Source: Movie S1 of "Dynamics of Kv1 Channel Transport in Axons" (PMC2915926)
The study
The authors film fluorescently tagged Kv1.2, a voltage-gated potassium channel, in living cultured rat hippocampal neurons, and test how the accessory subunit Kvβ2 and its associated proteins affect the channel's behaviour in axons.

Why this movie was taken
It is an example from neurons given both YFP-Kv1.2 and Kvβ2, transfected at 5 days in vitro and imaged 2 days later. It shows the proximal region of one axon. YFP marks Kv1.2; Kvβ2 is not shown in a separate colour. Signals are inverted, so darker means more YFP. Before filming, YFP along a segment of the axon was bleached with strong light, to make any unbleached channel entering it easier to see. Single panel, widefield camera, 100 frames, 1 s exposure, one frame every 2 s, 198 s in total. Left is towards the cell body, right towards the growth cone. Stated total length 78 µm (unclear whether this is the image width or the axon length); no scale bar or clock is printed.

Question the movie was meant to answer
Does tagged Kv1.2 move within the axon during filming, and if so in what form, in which direction and how fast?

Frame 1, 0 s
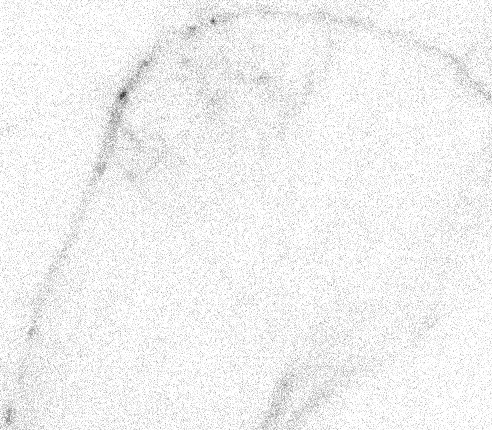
The axon of this young hippocampal neuron must be stocked with Kv1.2, a potassium channel that restrains excitability once it reaches the axonal membrane. From other work, Kv1.2 tetramers are assembled in the cell body's ER with cytoplasmic Kvβ2 subunits, sorted into vesicles at the Golgi and carried outward by kinesin along microtubules whose plus ends point toward the growth cone; Kvβ2 helps link channels to this machinery, partly through the plus-end protein EB1. Dynein could haul carriers back. The experiment lowers the YFP background so that unbleached channel arriving from either side can be tracked, which tells us whether Kv1.2 travels as discrete cargo or spreads diffusely.

At the start, the axon retains only a faint, continuous trace of YFP-Kv1.2, probably unbleached residue in membrane and small carriers too dim to resolve. Against it stand a few concentrated packets: the strongest where the axon curves, weaker ones just distal to it, and others toward the cell body, including one at the proximal edge of view. These could be transport vesicles, paused cargo, endosomes or fixed surface clusters; a single frame cannot tell which, nor show direction. The pale out-of-focus processes nearby are probably other neurites.

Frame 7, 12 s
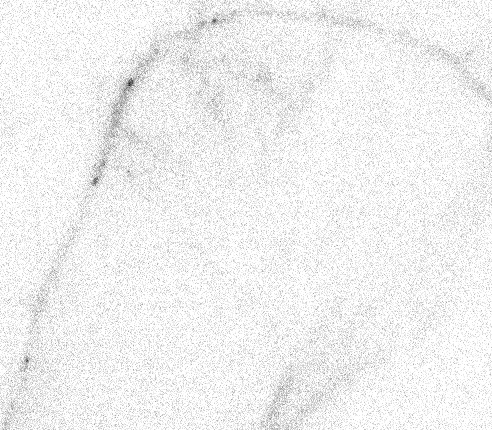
The axon is carrying Kv1.2 as discrete cargo toward the growth cone. One compact packet from the proximal axon advances in every frame and by 12 s comes close to a faint, stationary patch below the bend. It runs quickly for about 4 s, slows, then partly recovers, averaging roughly 1.4-2.2 µm/s depending on whether 78 µm is the axon length or the image width. A compact spot keeping one direction over this distance argues against diffusion and fits a vesicle pulled by plus-end-directed kinesin; the slowing could reflect fewer engaged motors or obstacles on the microtubule.

Other packets switch state. The one at the proximal edge stays nearly put for about 6 s, then one carrier runs outward and leaves a fainter one behind, so that signal held at least two. The strong packet at the bend sits still until about 8 s and then creeps distally. These were therefore paused carriers, not fixed surface clusters. The packet just beyond the bend stays parked, perhaps tethered or delivered. I see no clear retrograde movement yet.

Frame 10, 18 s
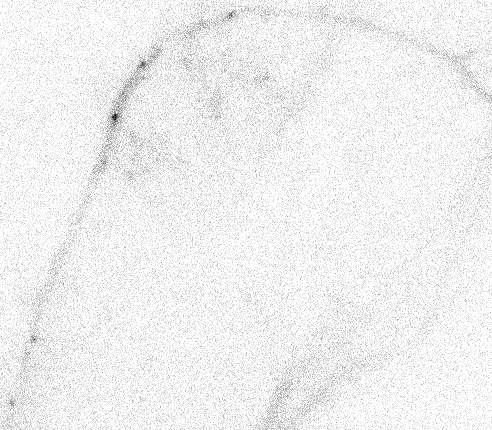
The axon's Kv1.2 carriers keep moving toward the growth cone, each stopping and starting on its own schedule. That points to control at the level of individual cargo rather than bulk flow of the cytoplasm. The leading proximal packet slows as it reaches the faint patch below the bend until 14 s, then runs past at about 1.4-2.2 µm/s, leaving the patch in place. Kinesin probably re-engaged after a brief hindrance, and the patch is probably tethered or slower cargo.

Ahead of it, the bend packet advances at only about 0.4-0.6 µm/s, so the faster carrier is closing the gap. The packet beyond the bend sits still until 14 s, then moves distally, so it was paused rather than delivered, as I had suggested it might be. The carrier that left the proximal edge advances until 16 s and then pauses. The fainter carrier it left behind is now distinct and barely moves: the two had shared one resting place, and only one was released. No packet moves clearly back toward the cell body.

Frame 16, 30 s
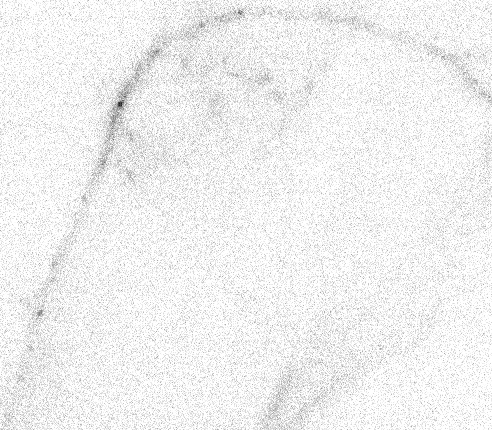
The axon's Kv1.2 carriers mostly shift from running to pausing around the bend, while those nearer the cell body keep advancing. The brightest carrier, probably the one that had run past the faint patch, stalls at about 20 s and restarts only at 30 s, so it has not caught the carrier ahead as I expected. That second carrier creeps distally until 24 s, then stops. The one beyond it stops by 22 s.

Meanwhile the paused proximal carrier resumes in small steps, averaging 0.2-0.4 µm/s and speeding up after 26 s. The fainter one left behind it waits until 24 s, then seems to run outward, becoming still fainter, perhaps smeared by moving during the exposure. Another very faint carrier, already ahead of both, becomes traceable from 24 s and moves outward toward the patch.

Motion elsewhere argues against an axon-wide halt. The stalls could instead reflect local microtubule ends, crowding or tethering, or motors detaching by chance. The faint patch still holds its place, and no carrier clearly returns toward the cell body.

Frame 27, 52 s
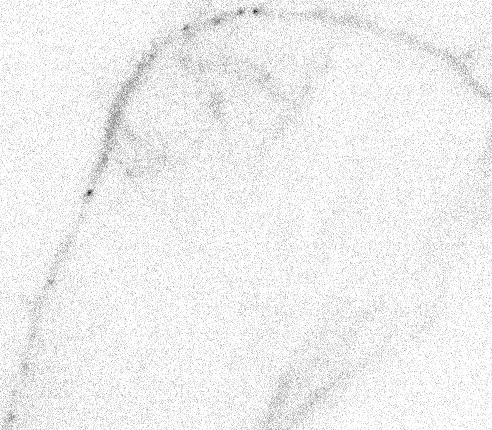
The axon's Kv1.2 carriers resume their outward runs at the bend, so the stalls I noted were pauses rather than arrests. The brightest carrier rounds the bend at roughly 0.9-1.8 µm/s with a brief halt at 38-40 s. By 52 s the same stretch holds a bright spot beyond the farthest parked carrier. Probably the runner passed the slower cargo, using another microtubule or more active motors; alternatively, the parked carrier left and the runner took its place.

The proximal carrier advances continuously, peaking near 1.0-1.6 µm/s at 44-48 s. The very faint carrier that was already ahead of it at 30 s runs at about 1.1-1.7 µm/s, reaches the stationary patch by 40-42 s and stops; the patch strengthens by 44 s as it arrives. A carrier slowed here before, hinting at local hindrance, though two cases could be chance. The patch then fades toward its earlier level, so the faint carrier has probably moved on.

Fresh cargo enters from the cell-body side by about 48-50 s, as another carrier there departs after a long pause. I see no clear return traffic, consistent with net kinesin-driven supply.

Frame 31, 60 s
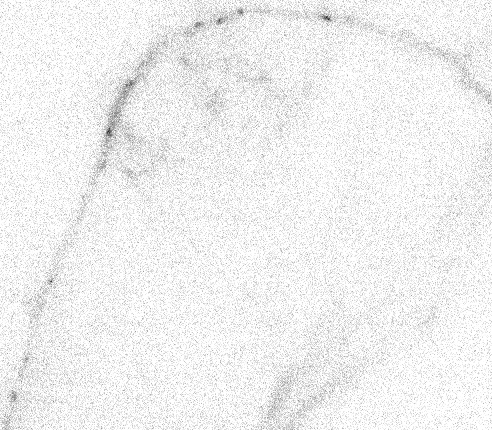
The axon again moves its Kv1.2 carriers independently, with fast, slow and parked cargo sharing the same stretch. The runner that reached the far side of the bend pulls away from the parked carriers at about 1.3-2.1 µm/s, slows sharply at 54-56 s, then speeds up again. The bright proximal carrier slows over the same 2 s before reaching about 1.4-2.2 µm/s at 58-60 s. A shared brake is unlikely, because a fainter carrier between them, distinct from 54 s, makes its fastest advance just then and slows afterward. Chance changes in engaged motors, or local obstacles, fit better.

The most proximal of the three parked carriers departs outward at 58-60 s, while the farthest stays put, so release too is decided cargo by cargo. Nearer the cell body, one carrier creeps at about 0.3-0.4 µm/s, another barely moves, and a third below the bend stays fixed, perhaps tethered. None clearly turns back, so visible traffic remains outward, as expected if kinesin dominates.

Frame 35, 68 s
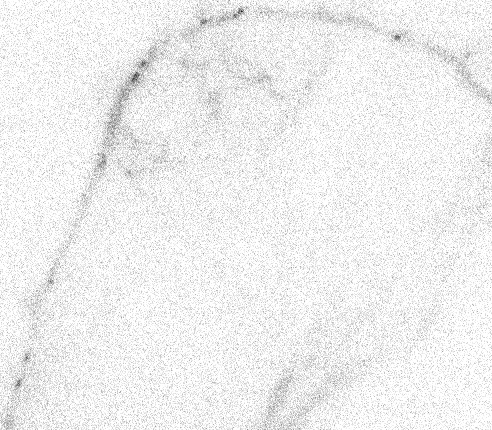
The axon's Kv1.2 carriers keep moving outward at very different speeds, so cargo is bunching within the bend. The bright proximal carrier nearly stalls at 62-64 s, then accelerates to about 1.3-2.0 µm/s by 66-68 s. The fainter carrier just ahead also hesitates at 62-64 s and resumes more slowly, so their gap shrinks several-fold without visible merging. Their shared hesitation hints at a local obstacle on this stretch, which weakens my preference for purely independent pauses, though coincidence is possible.

Farther out, the middle carrier creeps at roughly 0.2-0.3 µm/s almost up to the parked one, which still holds, while the one behind inches forward until 64 s, then pauses. The lead runner does not stop but slows, from about 1.1-1.7 to 0.5-0.8 µm/s, as the bright carrier speeds up, arguing against axon-wide braking. Near the cell body, one carrier creeps outward toward two that stay essentially fixed. Probably each carrier has different motor engagement or tethering. No clear retrograde run appears.

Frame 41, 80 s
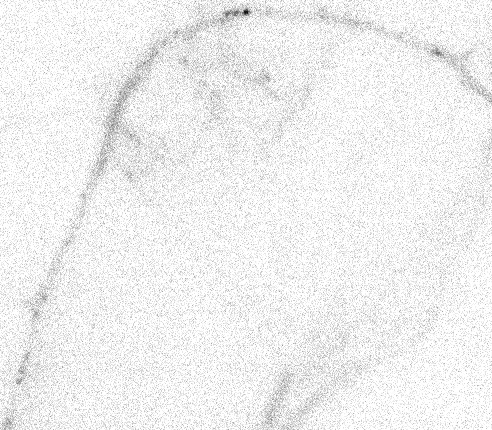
The axon is funnelling several Kv1.2 carriers onto one stretch past the bend. The bright carrier and the fainter one ahead overlap at 70 s as a single darker spot, an overlap too small for these optics to tell from fusion. A dimmer spot then keeps running at roughly 0.9-1.8 µm/s and by 78 s reaches the middle carrier, which had stepped forward at 72-74 s. At 80 s the strongest signal sits slightly beyond the old parking site, with a short trail behind. Cargo has probably piled up there, perhaps at a microtubule end or tether, but individual identities are lost.

The lead runner sprints until 70 s, then halts for about 8 s short of a fork, restarting by 80 s. Vesicles in C. elegans axons pause at microtubule ends (PMC7873188), one possible cause here.

Toward the cell body, one carrier leaves its resting place outward from about 76 s at roughly 0.7-1.2 µm/s. The next one out holds until 78 s, then is gone, with nothing new beyond it and a faint, smeared spot about 1.7-2.7 µm closer to the cell body at 80 s. The simplest reading is a backward step, which would need a minus-end-directed motor such as dynein, but one interval cannot establish a run.

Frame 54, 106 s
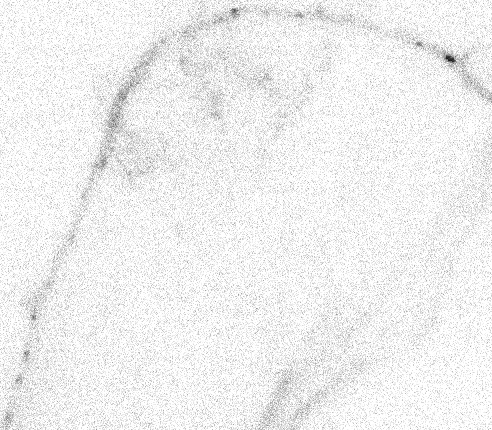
The axon returns one Kv1.2 carrier toward the cell body. The carrier that stepped back at 78-80 s keeps going at a steady 0.9-1.6 µm/s, coincides at 82 s with the outward-moving carrier, which makes that spot darker, and emerges on its cell-body side at 84 s, about 6-9 µm from where it started. By 86 s it has moved outward again and parks beside the carrier it had crossed. A run followed by reversal suggests opposing motors on one vesicle, probably dynein and kinesin; purified dynein and a kinesin on one vesicle can produce such reversals (PMC10662051). A fresh outward carrier is less likely, because no cargo nearer the cell body left to supply it.

Past the bend, the pile-up clears one carrier at a time. Two bright ones run outward while a third stays parked from 84 s, and a fainter one sets off later and stalls partway. The leader averages 1.0-1.6 µm/s until 98 s, then nearly halts until 104 s at the spot short of the fork where the old lead runner had waited, favouring a local obstacle there. The old runner has held at the fork since 84 s. By 106 s the leader reaches it and they overlap, with the follower behind. Nearer the cell body, three carriers barely shift after 88 s.

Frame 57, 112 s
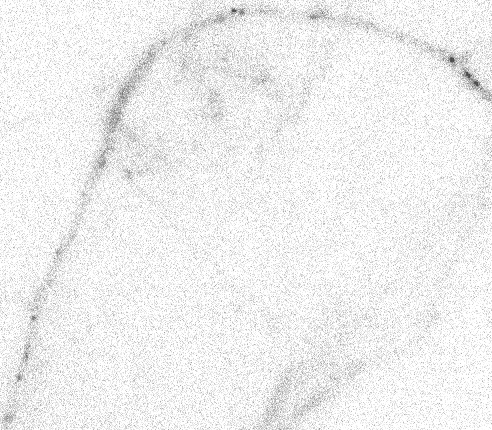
The axon frees the Kv1.2 cargo held at the fork, and the large dark spot there resolves into two carriers, so it was probably a cluster rather than a fused vesicle. It starts distally by 108 s and separates by 112 s, its leading member averaging about 0.6-1.0 µm/s and the other 0.4-0.6 µm/s. The follower runs in at about 1.1-1.7 µm/s, then stops at 110-112 s almost exactly where the cluster had stood. Repeated stopping at one place strengthens the case for a local, passable obstacle, perhaps microtubule ends or tethering; these carriers continue along the main axon, with none visibly entering the side process.

Back at the bend, the fainter carrier steps outward until 110 s and pauses again. The parked spot now shows two components, suggesting that it too held several carriers and one is detaching. Nearer the cell body, a faint carrier creeps outward from 108 s while others stay fixed. Visible movement remains outward.

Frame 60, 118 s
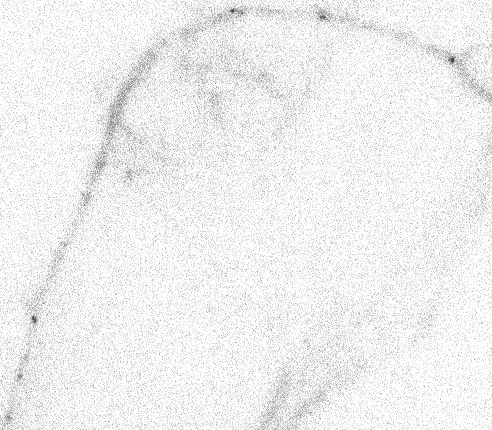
The axon passes the released Kv1.2 cargo onward. The two carriers beyond the fork occupy a single spot at 114 s and are gone by 116 s, most simply because both ran distally out of view; at least the last to leave must have covered 0.8-1.2 µm/s. The follower does not go with them but holds at the fork throughout, so this halt is specific to each carrier, consistent with tethering or disengaged motors at a site others have already passed.

Around the bend, the fainter carrier takes one outward step at 114-116 s and pauses again. The parked pair beside it keeps its spacing, so my suggestion that one was detaching is not supported.

Nearer the cell body, a second spot appears just behind a stationary carrier at 114 s, closes on it by 116 s and overlaps it by 118 s. It probably came from the fainter cargo behind, though a brief backward excursion by the stationary carrier is possible. Farther out, very faint carriers seem to advance. No sustained retrograde run appears.

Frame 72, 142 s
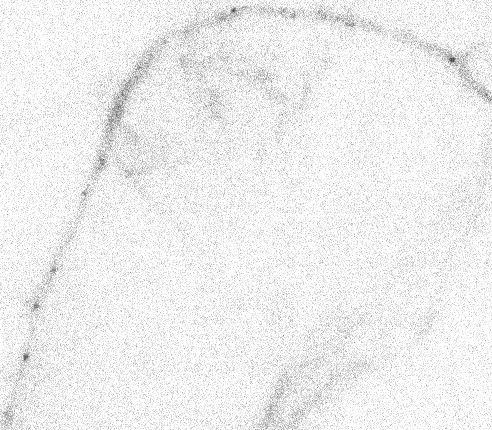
The axon keeps releasing Kv1.2 carriers singly from its stopping places, so carriers that overlap there have mostly paused together without fusing. Nearer the cell body, the combined spot from 118 s creeps outward, then resolves into two by 134 s. One departs at a steady 0.4-0.7 µm/s while its partner barely moves; either could be the newcomer. The carrier behind creeps until about 130 s and then parks. Farther out, a faint carrier runs at a similar speed until about 130 s, then halts.

At the bend, one of the parked pair leaves after 122 s, runs at about 0.4-0.8 µm/s and slows after 134 s, so I withdrew the idea of detachment too early. A fainter carrier appears behind it at 136 s, draws level by 138 s, and by 142 s a spot lies just ahead, so two carriers now share that place. The carrier farther on steps forward once, then only creeps. The one at the fork has not moved for 30 s.

Because partners at one site behave differently, tethering or motor engagement on each carrier probably sets release. These releases start slower than the earlier fast runs, perhaps because fewer motors are engaged. No sustained retrograde run appears.

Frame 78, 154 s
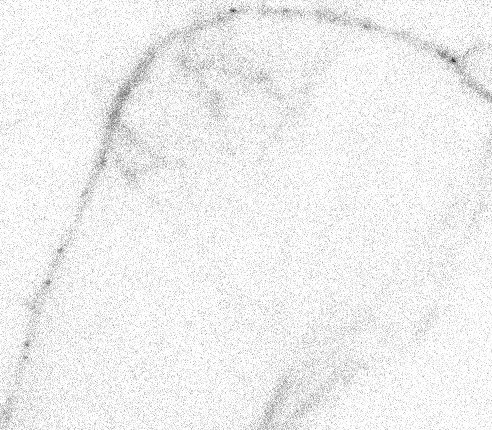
The axon releases another round of Kv1.2 carriers, again one at a time, and the bend-to-fork run is fast again. Of the two carriers sharing the place just past the bend, one stays put and the other leaves at 142-144 s. It hesitates as it comes level with the creeping carrier ahead at 146-148 s, then a spot emerges in front and covers the stretch to the fork at about 1.6-2.6 µm/s, lying just behind it at 154 s. The creeping carrier, or one like it, is still there, so overtaking is likely, although the two could have exchanged places. This weakens my idea that later runs are inherently slower; speed probably depends on how many motors engage. The carrier at the fork has now held for over 40 s.

Nearer the cell body, the lead carrier advances until about 148-150 s and parks, just as the one behind creeps and then jumps at 0.8-1.2 µm/s. The most proximal spot resolves into two dimmer ones at 152 s, the leading one moving outward. Probably two carriers had paused together, though one splitting is possible. None clearly runs back.

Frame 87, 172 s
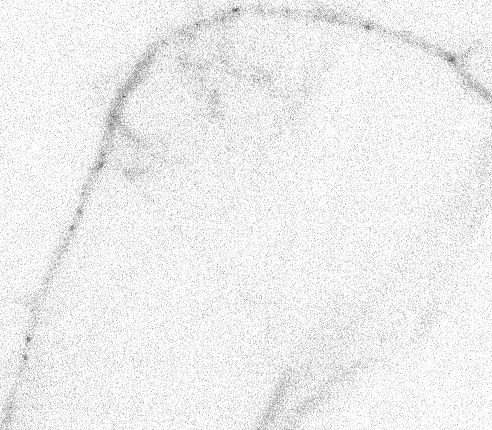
The axon brings two Kv1.2 carriers together and separates them again, which supports temporary co-localisation over lasting fusion. Below the bend, the trailing carrier resumes after 156 s and closes on the slowly creeping leader by 164 s. They overlap at 166-168 s and advance as one spot at about 0.5-0.8 µm/s, so they need not be parked to overlap. By 170-172 s two spots are resolved: one continues outward while the other stays near the shared position. Which is which is unknown; each probably has its own motors, although brief tethering to one another is possible.

At the fork, the runner does not stop. By 156 s cargo lies beyond the fork, at the distance expected had the runner kept its speed of about 1.9-2.9 µm/s, while the fork spot remains with little change in strength. Most likely it passed the parked carrier, although an exchange of places cannot be excluded, and it then probably left view. So the site holds one carrier yet lets another through, which fits hindrance on single tracks or tethering of single carriers better than a block of the whole axon.

The most proximal pair stalls again: its leader creeps until about 160 s, then parks beside its stationary partner. The bend carrier barely shifts, and I see no clear return run.

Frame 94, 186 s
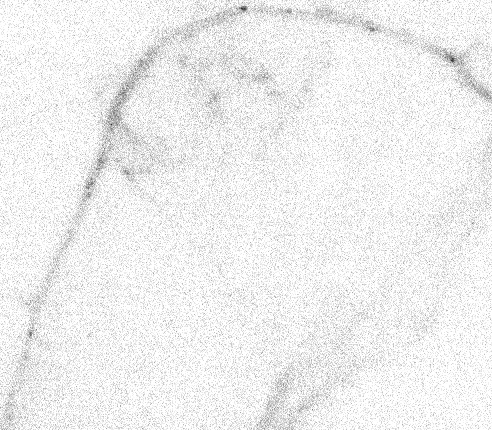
The axon moves the two Kv1.2 carriers that had just separated below the bend outward again, each at its own pace. Both hold until about 176 s. The leader then runs at roughly 0.5-0.7 µm/s and widens the gap by 180 s, but slows to a creep at about 182 s on reaching a faint carrier that had halted on this stretch at about 130 s and scarcely moved since. The trailing carrier picks up as the leader slows, peaking near 0.6-1.0 µm/s at 180-182 s, and nearly catches it by 186 s. Bringing cargo together again and again in this way needs only out-of-step pauses, probably set by each carrier's own motors, although a third carrier slowing here makes a local obstacle, or crowding by the faint one, plausible.

Elsewhere transport is slow. The carrier at the bend creeps outward, the one farther on takes a small step at 182-184 s, and the fork spot remains held. Of the most proximal pair, the leader inches forward while its stationary partner dims by 186 s, possibly through defocus. None runs back.

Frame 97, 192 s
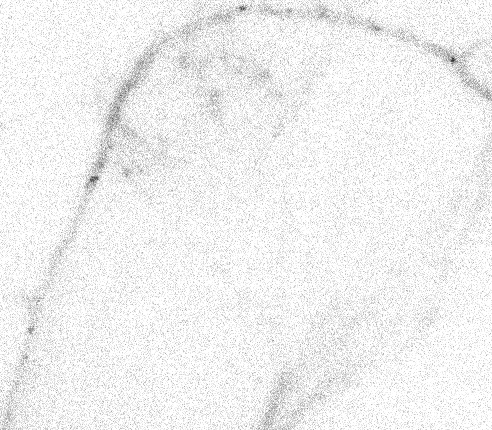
The axon brings the two Kv1.2 carriers below the bend together a second time, and they have almost stopped just short of the fixed patch. The trailing carrier closes the remaining gap at about 0.3-0.4 µm/s while the leader only creeps. By 190-192 s they overlap as one compact, darker spot, which the optics cannot tell from fusion; only a weak trace remains where the faint, slow carrier had sat, so it may have joined them. Since this pair separated after overlapping before, temporary co-localisation remains the likelier reading. Meeting again while slowed on a stretch that has held up other carriers modestly favours a local obstacle, such as a microtubule end or tether, although unsynchronised pauses could also explain it.

Elsewhere most cargo is paused. The bend and fork carriers hold their places, and the one between them takes a small outward step by 192 s. The stationary partner in the most proximal pair is visible again at 188 and 192 s at its old position, so its dimming was probably focus or noise rather than departure. I see no retrograde run.

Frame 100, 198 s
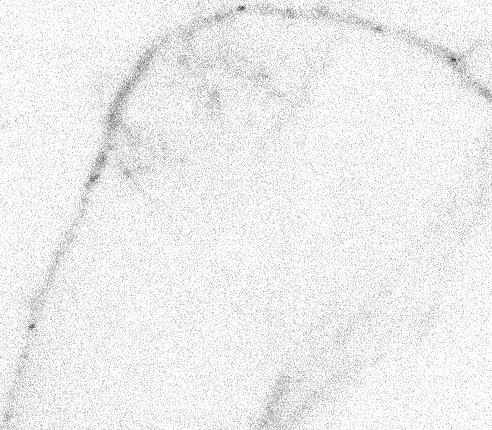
The axon ends the movie with most Kv1.2 cargo paused. Below the bend, the overlapping pair stays where it met and lengthens slightly along the axon without parting. The fixed patch just distal keeps its earlier strength, so neither carrier has clearly moved on to it, and whether they will separate again is left open.

The leader of the most proximal pair and the carrier between bend and fork creep outward at about 0.1 µm/s or less, while the bend and fork carriers hold.

Over the whole movie, tagged Kv1.2 moves as discrete packets, mostly outward, with runs often near 1-2 µm/s broken by slow creeping and long pauses. This fits kinesin-driven vesicles. One carrier near the cell body ran back at a similar speed at 78-84 s and then turned outward again, so opposing motors probably ride on at least some of this cargo. Other rare or dim return traffic could be missed, and without a comparison lacking Kvβ2 the movie cannot show its contribution.

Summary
The neuron supplies its axon with Kv1.2, the potassium channel that restrains excitability, by sending it outward in discrete carriers. From other work, these are probably Golgi-derived vesicles drawn by kinesin along microtubules; Kvβ2 binds KIF3 and EB1, both needed for Kv1 targeting to axons (PMC7824554). Bleaching left a faint axonal trace against which compact YFP-Kv1.2 packets stood out. One ran from the proximal axon at 0-12 s, while packets parked at the bend and the proximal edge later set off. Runs alternated with stalls, including pauses around the bend at about 20-30 s and fast travel past it by 52-60 s. Carriers bunched beyond the bend at 70-80 s and were released singly by 106 s. At 78-84 s one carrier nearer the cell body ran backward, then turned outward by 86 s. Cargo that gathered at the fork resolved into two carriers by 112 s and probably left distally by 116 s, while another stopped there. Further releases followed until about 172 s, including a fast run at 142-156 s that most likely passed the carrier parked at the fork. By 198 s most visible carriers were paused or creeping. Their differing schedules point to control of individual cargo rather than bulk flow.

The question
Yes: tagged Kv1.2 moves, as compact packets travelling mostly toward the growth cone. Runs often reach about 1-2 µm/s, sometimes more, interrupted by creeping at tenths of a µm/s and pauses lasting seconds to over 40 s. Runs at 0-12, 40-52, 58-60, 66-68 and 148-156 s show this best. One carrier also moved toward the cell body, about 6-9 µm in 6 s (0.9-1.6 µm/s), before reversing. The movie answers form and predominant direction clearly, but speed only partly, because the 78 µm scale is ambiguous, frames are 2 s apart and overlapping carriers lose their identities. Dim return cargo, or cargo bleached beforehand, could be missed; in a companion movie from another axon, also with Kvβ2, bright packets move steadily toward the cell body. Motor identity and Kvβ2's contribution cannot be judged without perturbation or a comparison.

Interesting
Several carriers slow or stop at the same places: just below the bend, beyond it, short of the fork (two carriers, 70-78 and 98-104 s) and at the fork (from 84 s). Yet another carrier most likely ran through the fork without stopping. Microtubule ends or tethers could hinder single carriers; vesicles in C. elegans axons pause at microtubule ends (PMC7873188). My confidence is moderate, because few carriers were seen and the fork may be a crossing neurite. Filming Kv1.2 with labelled microtubules and EB1, then comparing pause positions with randomised ones, would test this.

A carrier ran back and then outward again (78-86 s), suggesting that dynein and kinesin share a vesicle. My confidence in the movement is fairly high, though it crossed another carrier at 82 s. Faster filming with dynein inhibited would test the cause. Carriers also overlap and then separate (106-112, 166-172 s), suggesting temporary co-localisation rather than lasting fusion. Two-colour Kv1.2 carriers filmed at higher resolution could distinguish passing, tethering and fusion with later fission.

The continuous axonal YFP trace strengthens roughly 1.5- to 2-fold between the bend and the fork and beyond it, mostly by about 100-120 s, but hardly changes in the bend itself. Kv1.2 may be returning by membrane diffusion, as unresolved carriers or left by passing cargo. My confidence is low, since out-of-focus neurites also rise by about 20% and YFP photorecovery or focus could contribute. Measuring recovery with kinesin blocked and in fixed, bleached controls would separate these.

